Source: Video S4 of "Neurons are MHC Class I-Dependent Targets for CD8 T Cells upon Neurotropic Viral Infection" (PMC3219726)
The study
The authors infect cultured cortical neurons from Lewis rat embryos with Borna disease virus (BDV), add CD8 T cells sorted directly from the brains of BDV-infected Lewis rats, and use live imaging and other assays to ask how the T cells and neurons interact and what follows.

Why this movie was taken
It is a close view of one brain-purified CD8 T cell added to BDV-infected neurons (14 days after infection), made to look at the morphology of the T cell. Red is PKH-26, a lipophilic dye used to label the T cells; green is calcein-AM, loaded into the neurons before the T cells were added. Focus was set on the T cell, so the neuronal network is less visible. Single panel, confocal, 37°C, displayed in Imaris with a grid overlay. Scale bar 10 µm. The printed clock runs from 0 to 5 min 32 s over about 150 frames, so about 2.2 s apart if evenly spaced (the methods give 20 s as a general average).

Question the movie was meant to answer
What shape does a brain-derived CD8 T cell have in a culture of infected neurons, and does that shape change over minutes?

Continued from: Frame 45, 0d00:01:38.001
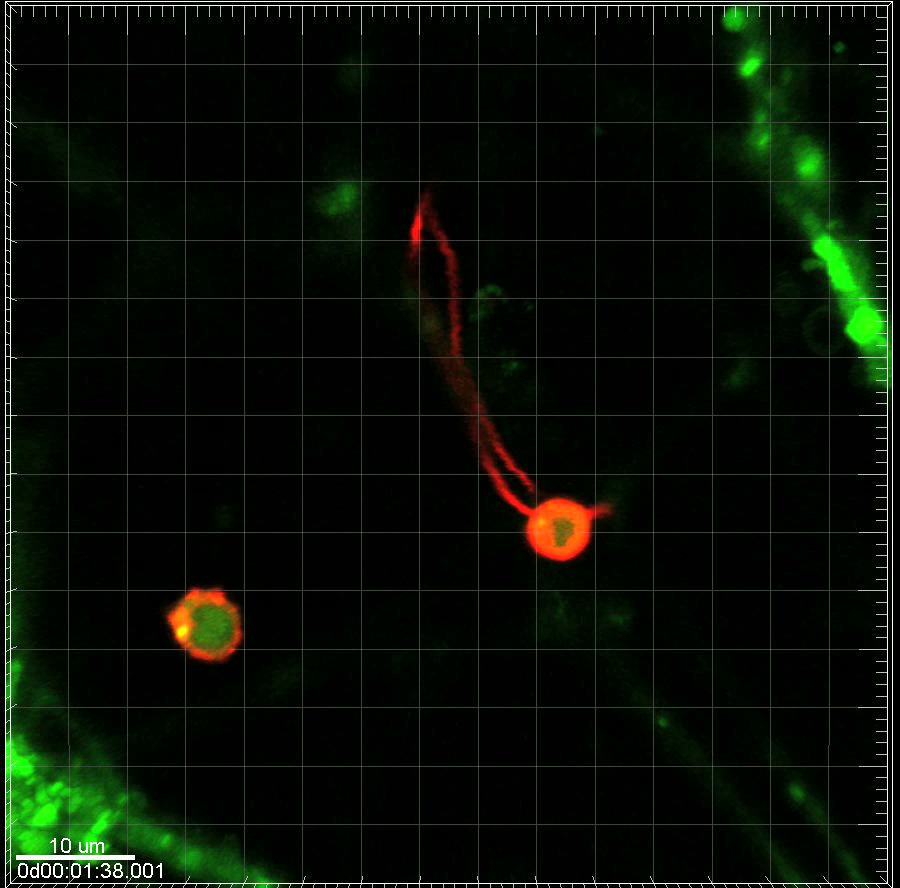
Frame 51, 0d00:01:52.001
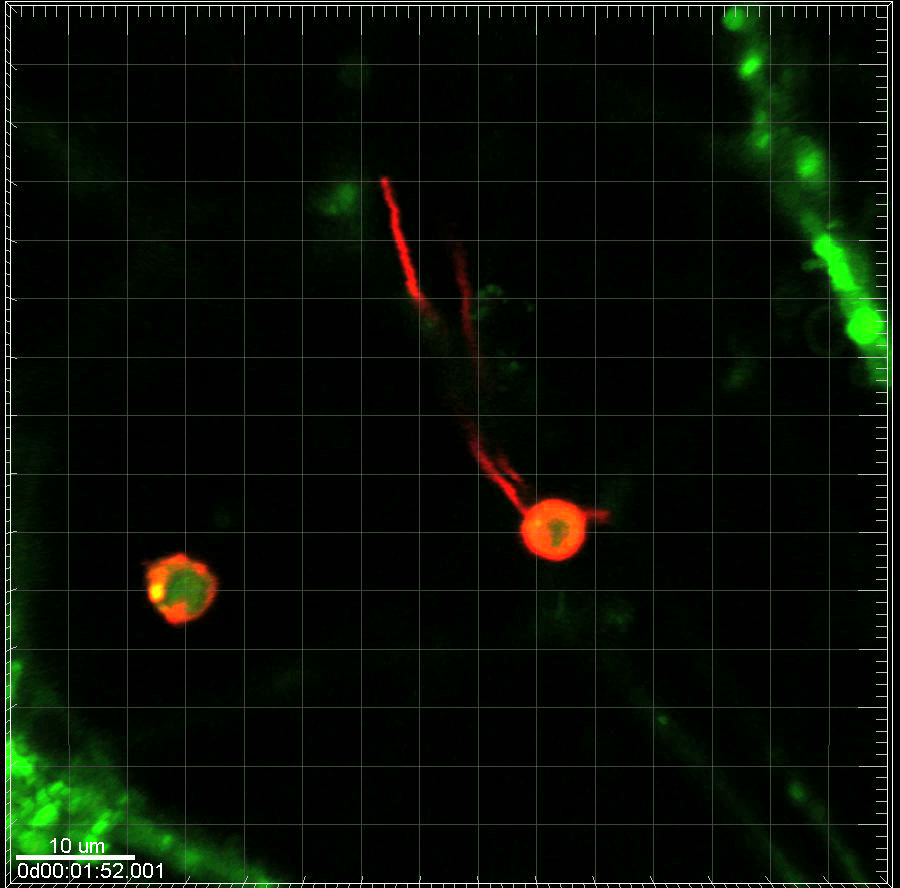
The first T cell keeps its round, parked body, and its two filaments are separate, free-ended extensions. The loop they seemed to form at 1:38 opens within 2 s, so their ends had only overlapped in projection, or touched briefly. At 1:40 the shorter filament can be followed almost back to the body and ends about 27 µm out, so my 23 to 25 µm was probably an underestimate with its end out of plane. The longer one, traced nearly whole at 1:46, still reaches about 30 µm. By 1:52 the visible ends lie 7 to 8 µm apart, while the middle stretches fade out of the plane. This is again bending without net growth.

The second T cell moves steadily away from the neuronal process, nearly 4 µm in 14 s (about 16 µm per minute), with little further turning. That speed is close to crawling, but it still shows no front or uropod, so drift stays likelier. A PKH-26-rich area that appears inside its lower rim by 1:52 could be internal membrane or a different section depth.

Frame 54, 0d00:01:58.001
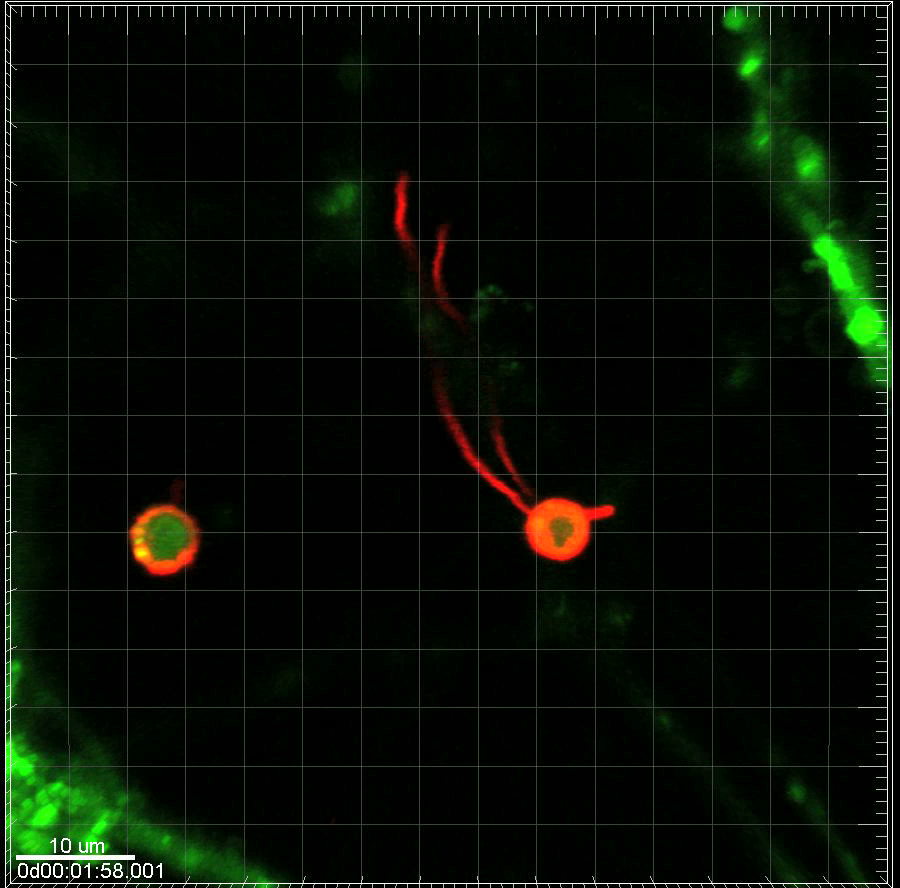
The second T cell also carries a thin process: one about 2 µm long emerges from its body by 1:54, is clearest at 1:56 and dims by 1:58. True outgrowth would be possible in that time, but its rim evens out, its calcein-filled interior widens and its one bright patch resolves into several spots, so the cell has more likely tilted or changed depth and brought an existing process into section. Those spots fit a vesicle cluster. The PKH-26-rich area now sits on the rim, so it was probably a surface knob and not internal membrane. The cell covers about 4.5 µm in 6 s (45 µm per minute), faster than typical crawling, which again favours drift.

The first T cell stays round and parked. Its longer filament bows outward near the body, opening a gap of 4 µm from its partner, while both tips shift only slightly, at about 30 and 24 µm out. Flexing thus reaches the proximal shafts, without net growth.

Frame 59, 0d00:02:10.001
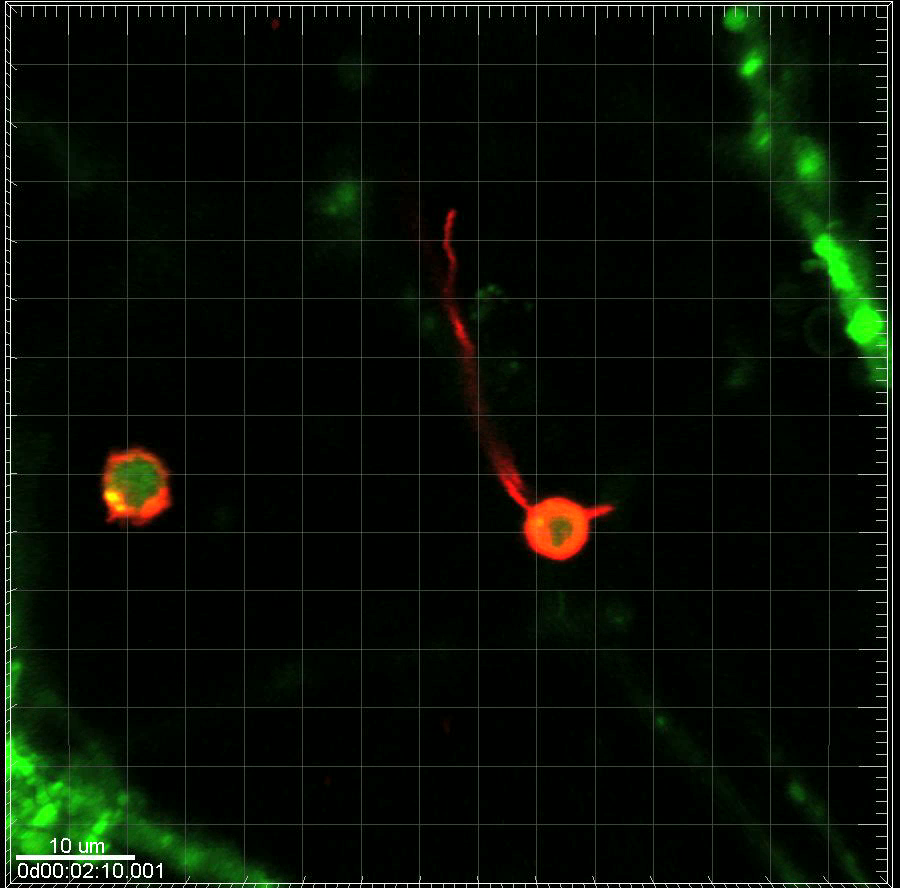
The first T cell stays round and parked while its two filaments fold back alongside each other. The 4 µm gap near the body narrows within about 4 s, and by 2:10 the proximal shafts form a single band. The longer filament's distal end fades from 2:00 and leaves only a faint trace, so it has probably tilted out of section. The other strand, probably the shorter, straightens, turns wavy, then hooks at its end, yet stays about 24 to 27 µm out. Changing bends at near-constant length again suit passive flexing; lying side by side does not show that the filaments adhere.

The second T cell's process returns at 2:00, still about 2 µm long, then vanishes by 2:04; the angular, knobbly rim reappears by 2:08. This supports my reading of a tilting cell more than growth, although ruffling could contribute. The cell moves about 5 µm in 12 s (26 µm per minute), away from the neuronal process. With its bright cluster at the side and no tapered uropod, drift remains likelier.

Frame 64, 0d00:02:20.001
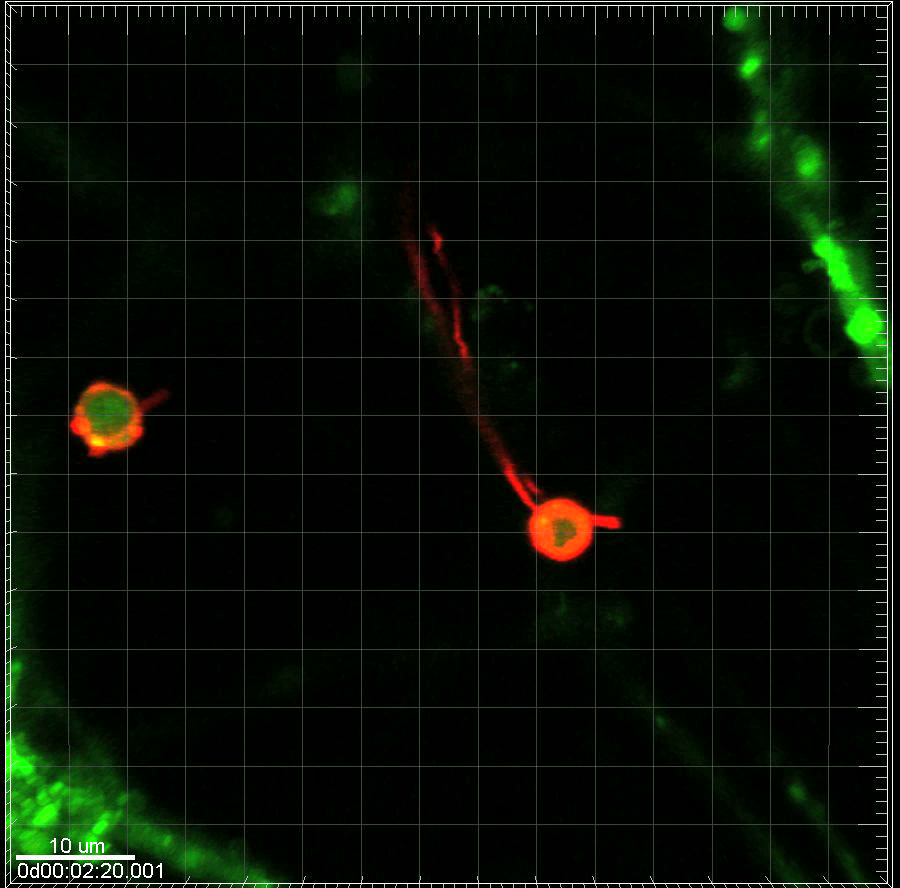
The first T cell keeps its rounded, parked body, and its two filaments part again soon after lying together, so they had not stuck firmly along their length. Two strands show beside the body from 2:12, and by 2:20 the distal ends have also separated by about 2 to 3 µm. The longer filament's tip returns faintly at 2:14, already about 30 µm out, before much of its distal shaft is seen by 2:18, which again means tilting back into section and not regrowth. The shorter one still ends about 25 µm out. The short process dims and returns at about its old length.

The second T cell travels about 6.5 µm in 10 s (near 40 µm per minute), while its vesicle-like cluster and adjacent knob turn together by roughly 30°. Its process reappears within one 2-second step at 2 to 3 µm, as a knob also comes into view elsewhere on the rim. It points roughly sideways to the direction of travel, fitting neither a leading front nor a trailing uropod, so a turning, drifting cell remains likelier than a crawling one.

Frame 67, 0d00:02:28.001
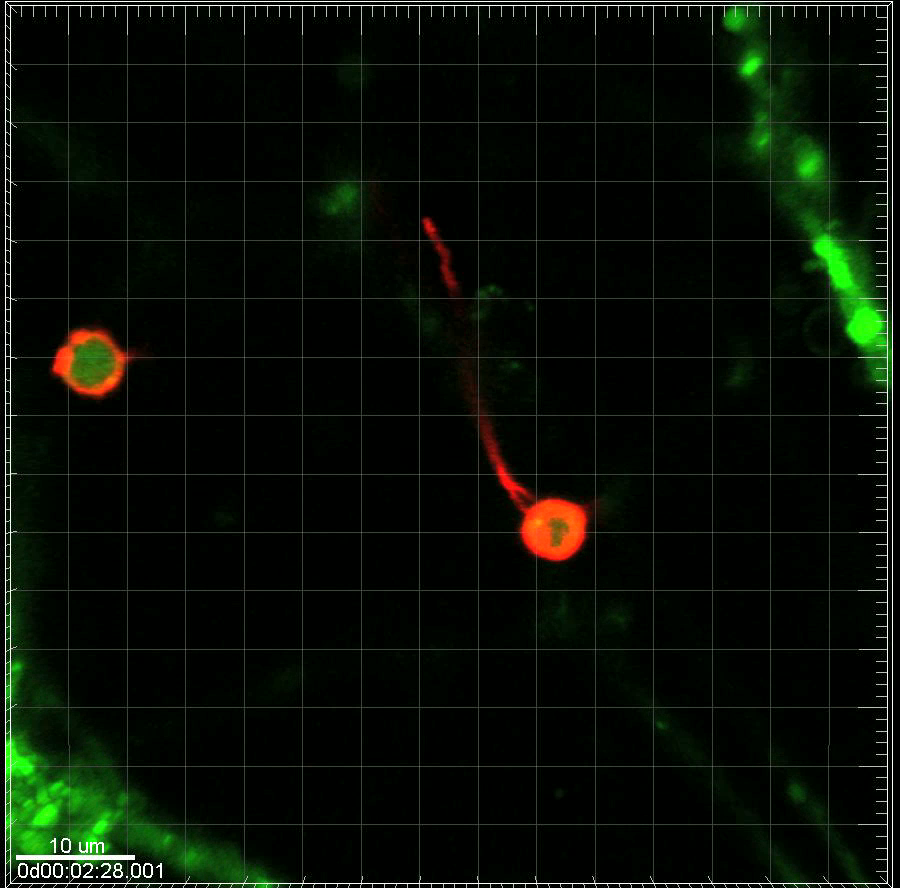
The first T cell keeps its round body almost fixed, shifting only about 0.6 µm, while its processes bend separately. The longer filament's tip is back in section at 2:22, already about 30 µm out. It swings more than 2 µm away from its partner within 2 s, then has nearly faded by 2:28. The shorter filament kinks sharply at 2:22, but by 2:24 it is a smooth curve traceable almost to the body, and its tip stays about 25 µm out throughout. Such a kink relaxing in 2 s suits a flexible strand. The short process pivots, then nearly vanishes by 2:28, probably tilting out of section.

The second T cell speeds up, covering about 1.6 µm by 2:24 and nearly 3 µm in the next 4 s (over 40 µm per minute). Its process and opposite knob turn together by roughly 15 to 20°, and its vesicle-like cluster leaves the section by 2:28. The process still points sideways to travel, so passive drift with tilting remains likelier than crawling.

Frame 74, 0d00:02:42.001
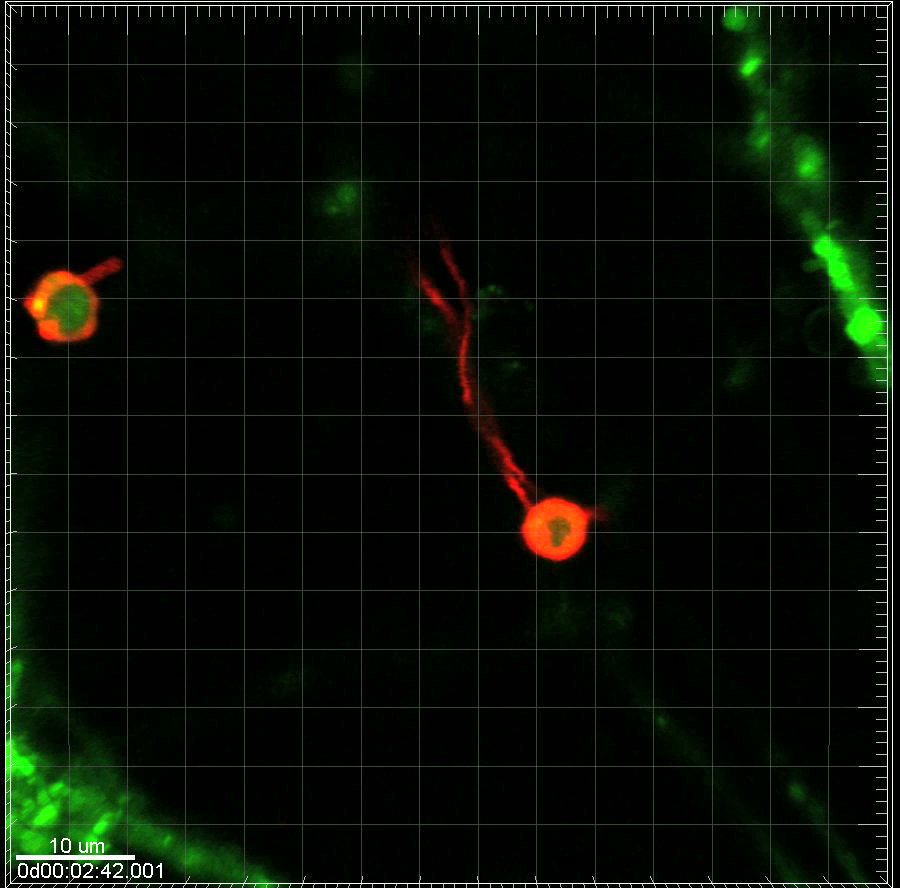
Both T cells now show the same basic shape, a round body with thin processes, and neither is forming a crawling front. In the second cell the process becomes a clear, blunt rod of about 3 µm by 2:36, its fullest view yet, and then keeps that length. Actin-driven growth could add 1 µm in that time, but the process and the opposite knob swing the same way by roughly 30 to 40°, mostly between 2:32 and 2:38, and the vesicle-like cluster returns. Turning and tilting of the whole cell explains all three. The cell moves about 5 µm in 14 s (22 µm per minute) with its process still sideways to travel, so drift remains likelier.

The first cell stays parked. Its longer filament's tip flashes into section at 2:30, already about 30 µm out, and is gone by 2:36. By 2:40 the two strands appear to cross about 15 µm out, and they splay apart beyond that point. Their ends shift within seconds, which again suits flexible strands tilting through the plane without net growth.

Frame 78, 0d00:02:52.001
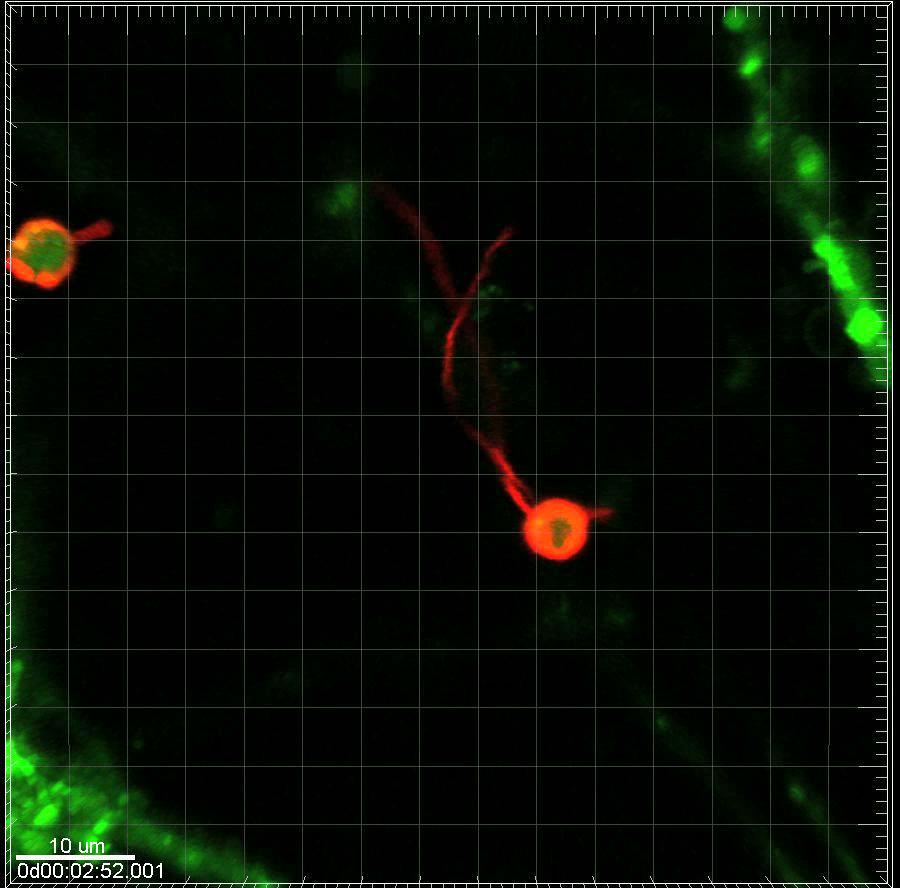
The first T cell keeps its round body parked while its two filaments cross like open scissors, spreading further apart than before. The shorter one sweeps sideways by about 6 µm in 10 s, most of it after 2:44, and bows 4 µm from its partner midway. The longer one's tip is back in section at 2:44, fades by 2:48, and returns by 2:52 about 12 µm from the other tip. Both keep their usual lengths and cross about 18 µm out. A uniform current should push such close strands the same way, so thermal bending or uneven flow fits better. Their proximal shafts hardly move, giving no sign of bending driven from the base.

The second T cell travels about 5 µm (29 µm per minute), fastest between 2:44 and 2:50, and reaches the field's edge. Its 3 to 3.5 µm process still points sideways to travel and swings only slightly, while the vesicle-like cluster first splits into spots and then dims. A tilting, drifting cell explains this better than crawling.

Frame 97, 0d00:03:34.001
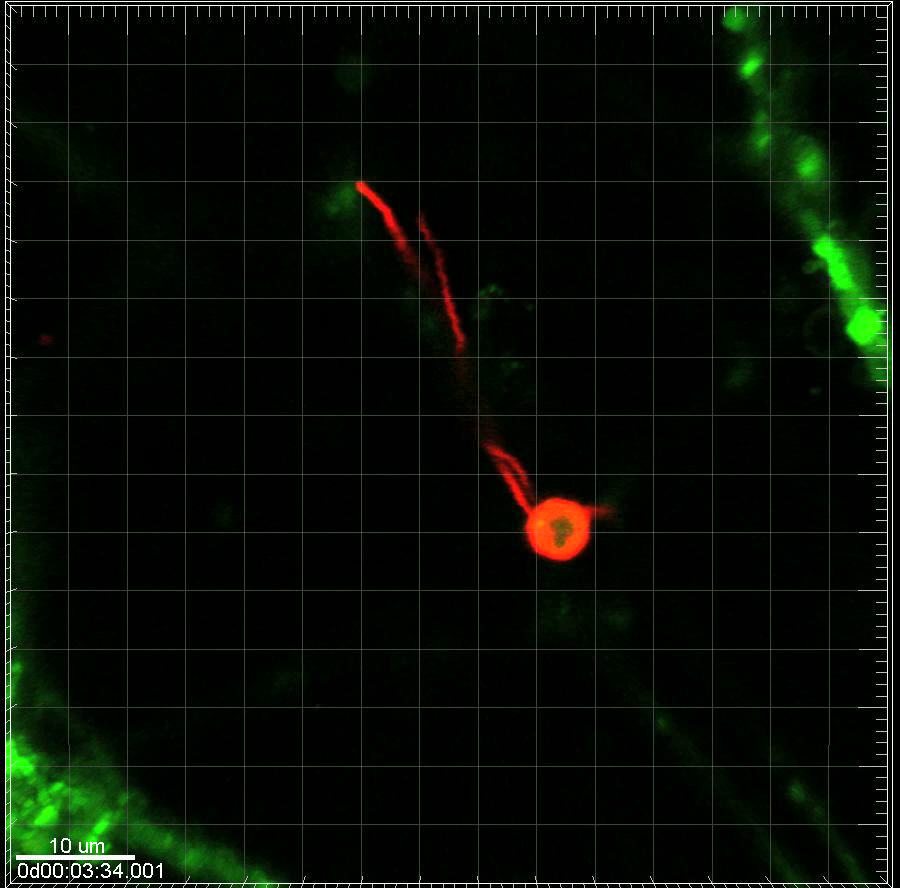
The first T cell keeps its round body parked for another 42 s while its crossed filaments swing back alongside each other. The shorter filament's tip moves about 8 µm towards the longer one, roughly half of it after 3:20, and the tips end about 6 µm apart, half their earlier separation. The shorter filament kinks at 3:28 and has straightened by 3:34. The longer one fades, then returns, still about 30 µm long. Near the body, one shaft now bows by 1 to 2 µm, so bending reaches the base, but its cause stays unresolved. At 3:22 to 3:24 the longer tip curls onto a blurred calcein-filled patch in projection, and by 3:28 it is straight again and beside it. The patch does not move, so contact is unproven, and any touch there was brief.

The second T cell moves about 8 µm by 3:12 (24 µm per minute), shows only as a sliver at the edge until 3:28 and has left by 3:34. Its process turns by nearly 40° in 6 s and is out of view by 3:04. It never shows a crawling front or uropod, so passive drift remains the likelier account.

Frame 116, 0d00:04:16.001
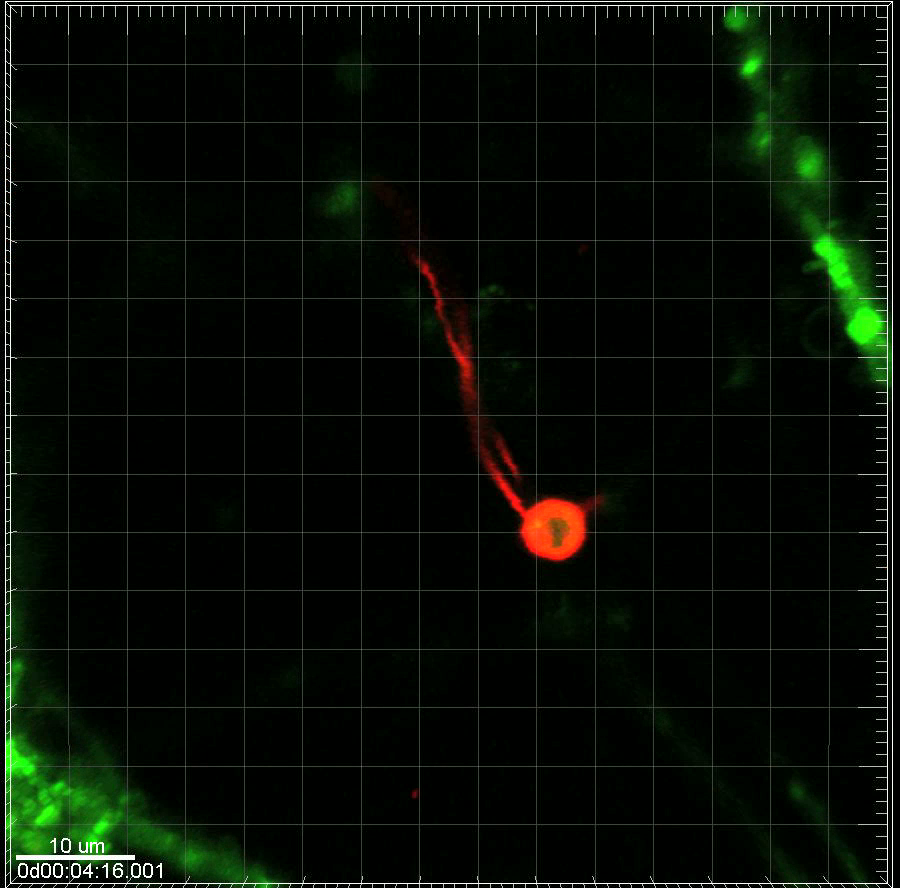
The T cell still shows no sign of spreading or crawling: its round body shifts by only about 0.3 µm in 42 s, while its filaments close up, part and close again. By 3:40 the longer filament's tip has moved about 2 µm away from the blurred calcein-filled patch, which stays put, so any contact there was not a lasting anchor. The two filaments, 6 µm apart at their tips at 3:34, now overlie each other as one line. At 4:02 they enclose a narrow loop, about 2 µm wide, with their ends meeting in projection, much as at 1:38, and by 4:10 the loop has gone. Repeated overlap without lasting joining suits two flexible, free-ended strands.

By 4:16 the distal ends are faint but still traceable near their usual reach, so tilting out of section explains the shorter appearance better than retraction. The short process dims at 4:02 and returns at about 2 µm, pivoted by roughly 20 to 30°. Passive flexing remains likelier than remodelling, though active bending at the bases is not excluded.

